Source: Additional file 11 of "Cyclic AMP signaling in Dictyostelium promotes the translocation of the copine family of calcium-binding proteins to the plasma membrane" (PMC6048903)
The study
Copines are proteins with two C2 domains and an A domain, known as calcium-dependent phospholipid binders. The authors express five Dictyostelium discoideum copines tagged with GFP and examine where they are in the cell and how they bind membranes and lipids.

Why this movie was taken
It is one of a series in which each tagged copine, and GFP alone as control, is filmed in live cells given cAMP, a natural signal that briefly raises intracellular calcium. Here the wild-type axenic strain NC4A2 expresses CpnF with GFP at its C-terminus (green shows the tagged protein). Cells were starved for 1 h, pulsed with 50 nM cAMP every 6 min for 5 h, plated in buffer with 2 mM caffeine (blocks the cells' own cAMP production) and 2 mM calcium, then stimulated globally with 5 µM cAMP. Single-panel laser scanning confocal time-lapse, 60× oil objective, one frame every 3 s, 22 frames. No clock or scale bar is visible in the frames supplied; whether the first frame precedes stimulation is not stated.

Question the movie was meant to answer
Does the distribution of CpnF-GFP within the cell change over time after cAMP is added, and if so, where and when?

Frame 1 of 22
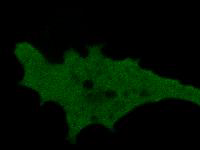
This is a single starved Dictyostelium cell, and the experiment asks whether its CpnF leaves the cytosol for a membrane when cAMP arrives. In aggregating cells, hours of starvation and cAMP pulses build up the surface receptor cAR1. From other work, cAMP binding to cAR1 acts through G proteins to trigger actin and PIP3 responses, and cytosolic calcium rises within seconds and falls again within about a minute, fed by entry from outside and release from stores. CpnF's paired C2 domains could sense that rise, since calcium helps many C2 domains dock onto acidic phospholipids, while its A domain probably binds partner proteins. Caffeine suppresses the cell's own cAMP relay, so the added dose should dominate.

For now CpnF-GFP behaves as a soluble protein: it fills the cytoplasm almost evenly, out into the blunt protrusions and the long tapering extension, with no bright rim at the plasma membrane. It is excluded from several round compartments, probably vacuoles or endosomes, whose membranes also carry no clear ring of CpnF. The cell is spread, with protrusions on several sides. This pattern fits low calcium before the response, but the frame cannot show whether cAMP has already been added.

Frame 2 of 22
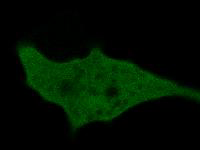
CpnF stays cytosolic over these 3 s: it still fills the cell body and protrusions, with no continuous rim at the plasma membrane and no rings on the vacuole-like compartments it is excluded from. If cAMP has already arrived, it has not yet driven visible membrane docking.

The cell's outline, though, is simpler. One blunt protrusion and several small points along the edge are gone, and the tapering extension is narrower. Dictyostelium is known to "cringe" after uniform cAMP, as actin and myosin II remodelling pulls protrusions in, and this could be its start. However, the margins are also softer and a different set of vacuoles appears in the cell body, so the optical section may simply have moved up from the adherent base, where thin protrusions lie. A focus shift, perhaps from adding the stimulus, probably explains much of the change; continued shrinkage in later frames would favour real contraction.

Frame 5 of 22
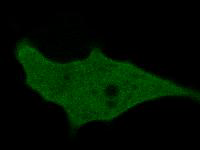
CpnF remains a soluble cytosolic protein through these 9 s, so any calcium rise has not yet recruited a visible amount of it to membranes. The cytoplasm stays evenly filled, without a sustained rim at the plasma membrane or a ring on the large vacuole.

The cell also keeps its spread shape: the side points hold their place, and the blunt end advances slightly at its tip, probably through local actin assembly. Continued shrinkage would have favoured a cringe, so its absence makes a focus shift the better explanation for the earlier change in outline. The cell either has not received cAMP or has not yet responded visibly.

Inside, the large vacuole persists while smaller CpnF-free compartments appear and vanish from frame to frame. These are probably endosomes or contractile vacuole bladders moving through the thin optical section, so their comings and goings need not mean fusion or emptying.

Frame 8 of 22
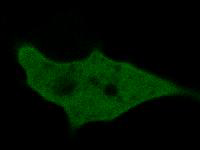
CpnF is still cytosolic after another 9 s, with no plasma-membrane rim beyond the patchy brightness at the edges and no rings on internal membranes. Any calcium signal so far has not visibly docked it.

The main change is inside the cell: a broad CpnF-poor compartment emerges toward the blunt end, barely hinted at two frames ago and then clear for the last two, while the older vacuole stays put. A softer dark patch lay at this same site about 20 s earlier and then faded, so the cell probably holds a large structure there that drifts in and out of the optical section. The nucleus is a good candidate. A contractile vacuole bladder filling in dilute buffer remains possible, since these cells constantly expel water. The tapering extension fades steadily over the same seconds and smaller compartments change too, which also favours a section moving up through the cell.

The blunt tip draws back slightly in the last frame, probably local remodelling, while the side points hold. That is too little to call a cringe, so the cell shows no clear response to cAMP.

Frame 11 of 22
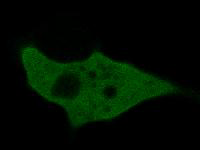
CpnF remains cytosolic over these 9 s, with no sustained rim at the plasma membrane. Even the compartment toward the blunt end, now crossed through a broader part, has no ring of CpnF, so any calcium rise has not visibly docked the protein here.

That compartment goes from a soft, shallow patch to a large CpnF-poor area with a firmer border, most of the change coming in the last 3 s, while the older vacuole keeps its size. Contractile vacuole filling could do this, but the abrupt step, the newly visible small compartments and the fainter tapering extension also fit a shift of the optical section. The nucleus remains possible too, because a copine-GFP fusion is probably too large to diffuse in freely. A sudden collapse later would favour a contractile vacuole.

The blunt protrusion continues its slow withdrawal and narrows, but the side points hold. This still looks like local actin remodelling rather than a whole-cell cringe.

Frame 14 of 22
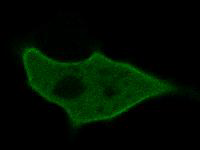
CpnF now leaves the cytosol for the plasma membrane, the first clear response in this movie. The cell edge brightens faintly along one flank within 3 s, then along most of the margin, and by the current frame a thin rim follows nearly the whole outline, including the blunt protrusion, while the cytoplasm dims by about 16%. Opposite changes at edge and interior argue for redistribution rather than a focus shift or bleaching alone.

A rise in cytosolic calcium has probably just begun, though calcium is not imaged here. It would let the C2 domains dock onto acidic lipids such as phosphatidylserine on the plasma membrane's inner face; cortical partners could also help. Docking starts about 33 s into the recording. Companion films in this series are described as starting after stimulation; if that holds here, this cell is slow, because other cells given uniform cAMP reach peak calcium at about 12 s (PMC13696953). Late arrival of the cAMP or a delayed response could explain the lag. A soluble protein diffuses across a cell in seconds, which suits the speed of the move itself.

The internal compartments show no CpnF ring, so docking looks selective for the plasma membrane. The large CpnF-poor compartment persists without collapsing, and the outline barely changes: recruitment precedes any visible cringe.

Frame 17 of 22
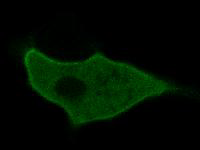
CpnF stays docked at the plasma membrane for these 9 s, but the recruitment has stopped growing and is probably starting to reverse. The rim along the two long flanks thins and becomes patchier over the last two frames, while the blunt protrusion keeps a clearer edge. The cytoplasm has not visibly brightened in return, so release is only tentative. A falling calcium level would weaken C2-lipid binding and let CpnF diffuse back, whereas the stronger edge at the protrusion could reflect more acidic lipid, cortical partners or just a steeper membrane there.

The large CpnF-poor compartment keeps its size and round shape without a ring, which makes the nucleus more likely than a filling contractile vacuole. The smaller, older vacuole fades away over about 6 to 9 s, either by discharging or by leaving the optical section.

The cell draws in slightly at the blunt end and the base of the tapering extension, too little to call a cringe. At the same time a very faint haze of CpnF spreads beyond the blunt tip, so the cell probably has thin protrusions there above the optical section.

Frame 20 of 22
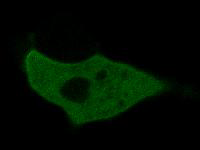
CpnF now lets go of the plasma membrane and returns to the cytosol, so its recruitment was transient. The rim is still traceable on the flanks after 3 s, weakens over the next 3 s and is almost gone by the current frame, lasting longest at the blunt protrusion. The cytoplasm brightens as the edge fades, almost to its level before docking, the return that was missing earlier. This supports release over bleaching, and the steady outline argues against a focus shift as the whole cause.

Counting from the first faint edge, docking and release take roughly 20 to 25 s. Falling calcium, as pumps and exchangers clear it, would probably loosen the C2 domains from acidic lipids.

The large compartment stays round and ringless, still compatible with a nucleus. A smaller one beside it appears and sharpens over 6 to 9 s, either a filling contractile vacuole bladder or a vacuole entering the optical section.

The cell completes this CpnF cycle without a clear cringe. Instead, a thin, faint projection becomes distinct beyond the blunt tip, and a slight bulge starts on the outer flank of the blunt end, so actin-driven protrusion probably continues there.

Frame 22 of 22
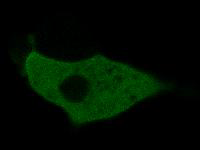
CpnF is back to its starting state: over these 6 s it fills the cytosol evenly, with at most a trace of a brighter edge and no second rise at the plasma membrane. The added cAMP is not withdrawn in this protocol, so the return would suggest that the signal driving docking adapts, probably because calcium entry and store release subside while pumps clear the ion. Calcium itself was not imaged, so that link remains inferred.

The blunt end is now protruding again. A small lobe filled with CpnF pushes out from its outer flank within 3 s, a second faint patch appears beyond it 3 s later, and the thin projection at the tip brightens. These could be new pseudopods or blebs, or protrusions coming into the optical section, and they carry no distinct CpnF rim.

The smaller compartment beside the large one shrinks, fades and shifts toward the cell edge over 3 s, and is gone 3 s later. A contractile vacuole bladder discharging would do this, but movement out of the optical section would look similar. The large compartment stays round and ringless, still probably the nucleus.

The cell otherwise keeps its overall shape. In this one cell, CpnF visits the plasma membrane once, briefly, without visibly joining internal membranes.

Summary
CpnF behaves as a soluble protein that can dock reversibly onto the plasma membrane. From 0 to 30 s (frames 1–11), it fills the cytosol of this starved cell without a sustained rim. At about 33 s it begins to gather at the cell edge, first along one flank, and by 39–42 s it lines nearly the whole margin, about 1.5 times as bright as the cytosol, which has dimmed by 16–18%. The rim starts to weaken by about 45–48 s, and by 57 s most CpnF has left it. At 63 s the protein is evenly cytosolic, at nearly its starting brightness, so bleaching does not explain the change.

The probable chain, known from other work and not imaged here, is that cAMP binds its surface receptors, cytosolic calcium rises, and the C2 domains bind acidic lipids until calcium falls. No abrupt cringe appears. The blunt end draws back slowly, and the tapering extension fades steadily from before docking, mostly as expected if the optical section rises or the strand thins. In the last frames the cell shows new small protrusions at the blunt end.

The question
Yes: CpnF-GFP moves from cytosol to plasma membrane and back once, with docking and release taking roughly 20–25 s. Frame 11 shows the cytosolic state, frames 12–14 the recruitment, frames 14–15 the peak, frame 17 a rim that is still clear but past its peak, and frames 20–22 the return. No internal membrane visibly gains CpnF.

The movie answers where and when within the recording clearly for this cell, but the full question only partly. The moment of cAMP addition is unmarked. Companion films are described as starting after stimulation; if this one did too, the delay was at least 33 s, longer than the roughly 12 s to peak calcium reported elsewhere (PMC13696953). In a companion film, CpnF with GFP at the other end peaks at the membrane about 30 s in, and GFP alone forms no rim, so the docking probably belongs to CpnF. Some starved cells also move the related CpnA to the membrane spontaneously (PMC1327671), so one cell without a marked stimulus cannot prove that cAMP was the trigger, and calcium is not shown.

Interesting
First, CpnF docks at the plasma membrane but rings no visible vacuole. CpnA does also reach intracellular vacuoles in most starved cells that show the spontaneous response (PMC1327671), so the copines may differ, or thin rings could escape detection here. The choice of membrane could reflect its acidic lipids or locally higher calcium. I am fairly confident of the pattern, less of the cause. Co-imaging a phosphatidylserine probe, organelle markers and a calcium sensor, plus C2-domain mutants, would test it.

Second, docking starts on one flank and lasts longest at the blunt protrusion, although the stimulus is global. Cortical partners or slower local calcium clearance could hold CpnF there, but a steeper membrane could mimic this. The same end then shows new protrusions, which may or may not be linked. My confidence is low; a general membrane dye, z-stacks, an actin marker and latrunculin, which disassembles actin, would help.

Third, the large round compartment stays CpnF-poor throughout docking and release, and a faint patch at its site already shows early on. It is probably the nucleus, which would mean that CpnF-GFP is largely kept out and that the response does not send it there. My confidence is moderate. A histone-RFP marker would identify it, and a contractile vacuole marker would test the alternative.

